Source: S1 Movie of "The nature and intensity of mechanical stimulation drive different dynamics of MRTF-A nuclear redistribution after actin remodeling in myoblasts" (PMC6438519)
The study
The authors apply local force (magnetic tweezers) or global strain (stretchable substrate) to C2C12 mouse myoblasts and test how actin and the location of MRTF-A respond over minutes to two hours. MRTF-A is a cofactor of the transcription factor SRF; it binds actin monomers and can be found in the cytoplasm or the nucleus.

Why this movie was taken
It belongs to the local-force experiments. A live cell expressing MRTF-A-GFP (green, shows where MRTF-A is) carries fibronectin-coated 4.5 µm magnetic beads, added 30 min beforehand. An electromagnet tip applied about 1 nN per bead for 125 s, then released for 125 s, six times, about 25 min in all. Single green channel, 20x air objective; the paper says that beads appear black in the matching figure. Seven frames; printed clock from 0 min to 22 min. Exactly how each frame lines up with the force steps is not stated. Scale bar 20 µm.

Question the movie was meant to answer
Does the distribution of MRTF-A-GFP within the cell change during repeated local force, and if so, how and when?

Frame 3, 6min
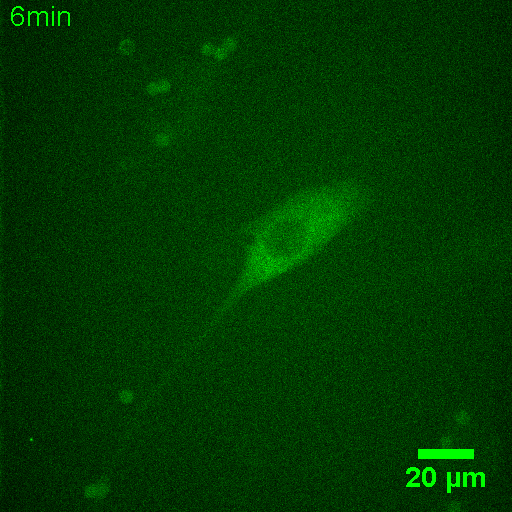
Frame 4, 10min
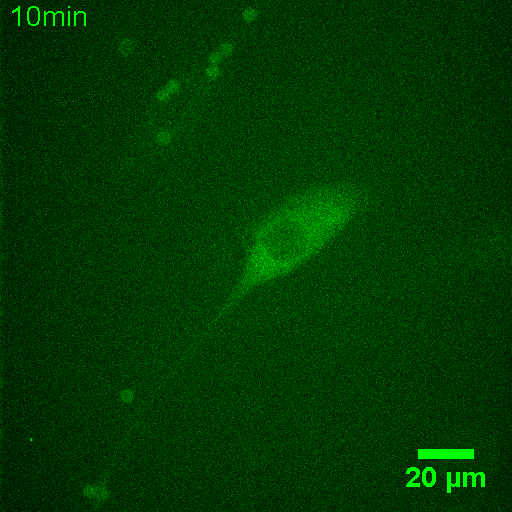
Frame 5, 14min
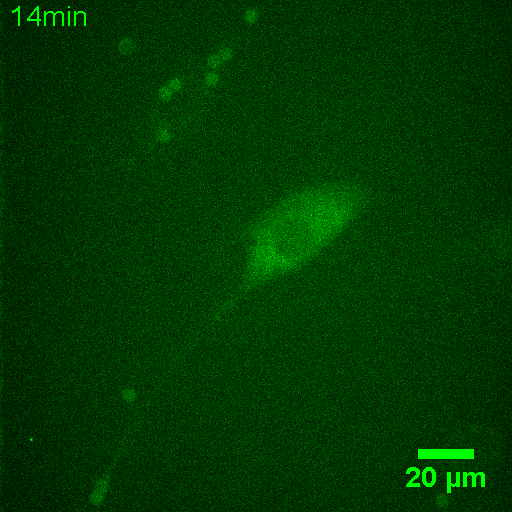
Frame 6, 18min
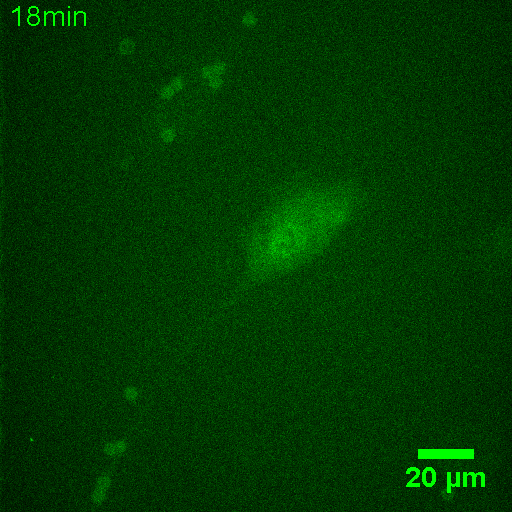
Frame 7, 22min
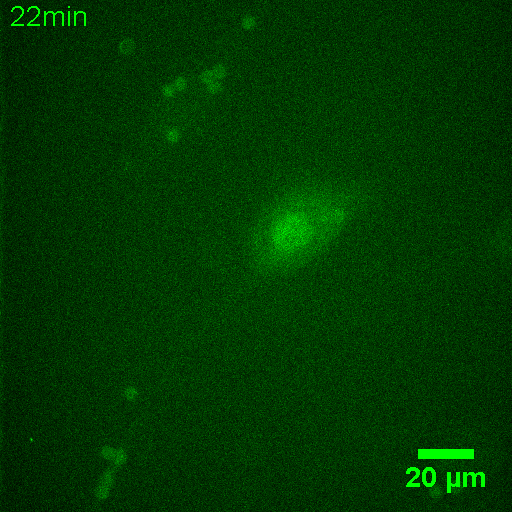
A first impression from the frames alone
MRTF-A enters the nucleus late and steeply, after repeated pulls with little change. The frames show the nucleus darker than the cytoplasm through 10 min, a weakened contrast at 14 min, a bright nucleus at 18 min and a brighter one at 22 min. Bleaching cannot reverse the contrast. From established knowledge, lower free G-actin unmasks the MRTF-A import signal and reduces its export. My inference is that the delay could reflect a threshold in the monomer pool, a signal accumulated over pulls, or a spontaneous switch. The nuclear gain did not visibly reverse although at least one release probably fell within it. One cell, no actin label and no unpulled control leave the cause open.

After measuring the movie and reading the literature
MRTF-A enters nucleus late in one cell
In the one bead-pulled muscle precursor cell shown, a gene-regulating protein stayed mostly outside the nucleus for about ten minutes and then moved in over the next twelve, but one cell without an unpulled control cannot show what caused it or set the delay.

No test in these files can assign the cause: there is no unpulled bead control, no variation in pull number and no actin label in this cell. What can be said is what one cell did.

MRTF-A is held in the cytoplasm when free actin monomers are plentiful. In the 1 scorable cell of this movie, the nucleus-to-cytoplasm ratio stays at 0.69-0.75 through 10 min, reaches 0.90 at 14, then 1.81 and 2.44. Nuclear signal itself doubles, 48 to 103 counts, while total signal falls only 7% over the last 8 min. Blurring the first frame can lift the ratio to 1.29 but not produce the nuclear gain. The cell also looks paler and flatter at the end, so the ratio probably overstates the change.

The paper images at the end of each stimulation, so by inference three pulls passed with little change and the gain spans two releases without visible reversal. Two facts suit a delayed actin response. Mean actin around beads in 6 other cells steps up near 14.5 min (Fig 2D). In the 1 stretched cell of S5 where I measured both, actin climbs from 45 to 59 min and most of the MRTF-A rise follows, although that actin ratio later falls while MRTF-A stays. Neither shows monomer loss in the pulled cell.

Other evidence pulls the other way. Late, fast entry occurs in 1 of 4 scored stretched cells: one S4 cell goes 0.44, 0.71, 2.08 at 7, 15, 23 min, but its neighbour has already reached 1.93 at 7 min, S5 is slow, and S3 begins nuclear. That one late cell had a single static stretch, so counting pulls is not required, with the caution that it carries mCherry-actin. In the population, force lowers the cytoplasmic class from about 75% of 29 to 42% of 23 cells, but the mainly nuclear class stays about 21%; the gain is homogeneous. This showcase cell therefore goes further than the population effect. Spontaneous entry is expected in about 5% of unstretched cells in 22 min, and the bead-free controls do not separate bead contact from pulling.

The source shows this cell's end state (Fig 2A) and reports 'by 30 minutes'; it does not plot or describe the delay. Repeated stretch driving MRTF-A to the nucleus is known (PMC4346610). What is left as new is the timing in one cell: real, modest, and unexplained until pull number is varied with actin and MRTF-A imaged together.

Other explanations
(1) Spontaneous switch, or response to bead/fibronectin contact or light, about 30%. For: nuclear class equal with and without force; unstretched cells also switch; controls were bead-free cells in the same fields, so contact is not separated from pulling. Against: low basal rate; same-field controls probably had similar light (inference). (2) Summing over pulls as a necessary step, about 8%. For: onset after three pulls. Against: 1 S4 cell shows a similar late switch under one static stretch, though with mCherry-actin; pull number never varied. (3) Cell flattening or injury. For: bright field shows the cell paler and ruffled at the end; no viability marker. Against: nuclear mean doubles and nuclear share rises 0.15 to 0.33. Likely inflates the ratio; under 5% as whole cause. (4) Focus, bleaching, saturation or scaling alone: under 3%. Percentages for 1-4 and the best inference overlap slightly because summing (2) is one way force could act.

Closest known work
Nearest: PMC6438519, the source (opened): same cell, end state, G-actin mechanism and actin time course. Left as new: only the timing of entry in this 1 cell. PMC4346610 (Cui 2015, opened at its MRTF-A passages): repeated substrate stretch moves MRTF-A into fibroblast nuclei, plateau by 2 h, and it returns after 2 h stretching stops; differs in stimulus, hours-long scale and no single-cell onset in those passages. PMC4963197 (abstract opening only): signal-regulated G-actin controls MRTF nuclear accumulation; no force. Iyer et al. and the bead-force work of ref 31 are known only through the source's introduction; not found or opened, so an earlier report of such a delay cannot be excluded.

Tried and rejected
Defocus by blurring frame 1: ratio up to 1.29, no nuclear gain. Bead sharpness: no trend. Neighbours in this movie: too dim to score (about 7-13 and 0-2.5 counts). S2 actin ring: frames 1-7 read 1.34, 0.91, 1.04, 0.97, 1.16, 1.15, 1.39; frame 1 has an overlaid arrow and bright rim, so this neither proves nor refutes a step. First S4 scoring used a poor background patch (39 gave impossible negative values for the right cell); replaced by a low-percentile background. The S4 upper-left cell was scored only with that poor background and is left out. S3-S5 ratios use hand-placed patches and are approximate. Searches for threshold or spontaneous MRTF-A switching found nothing closer.

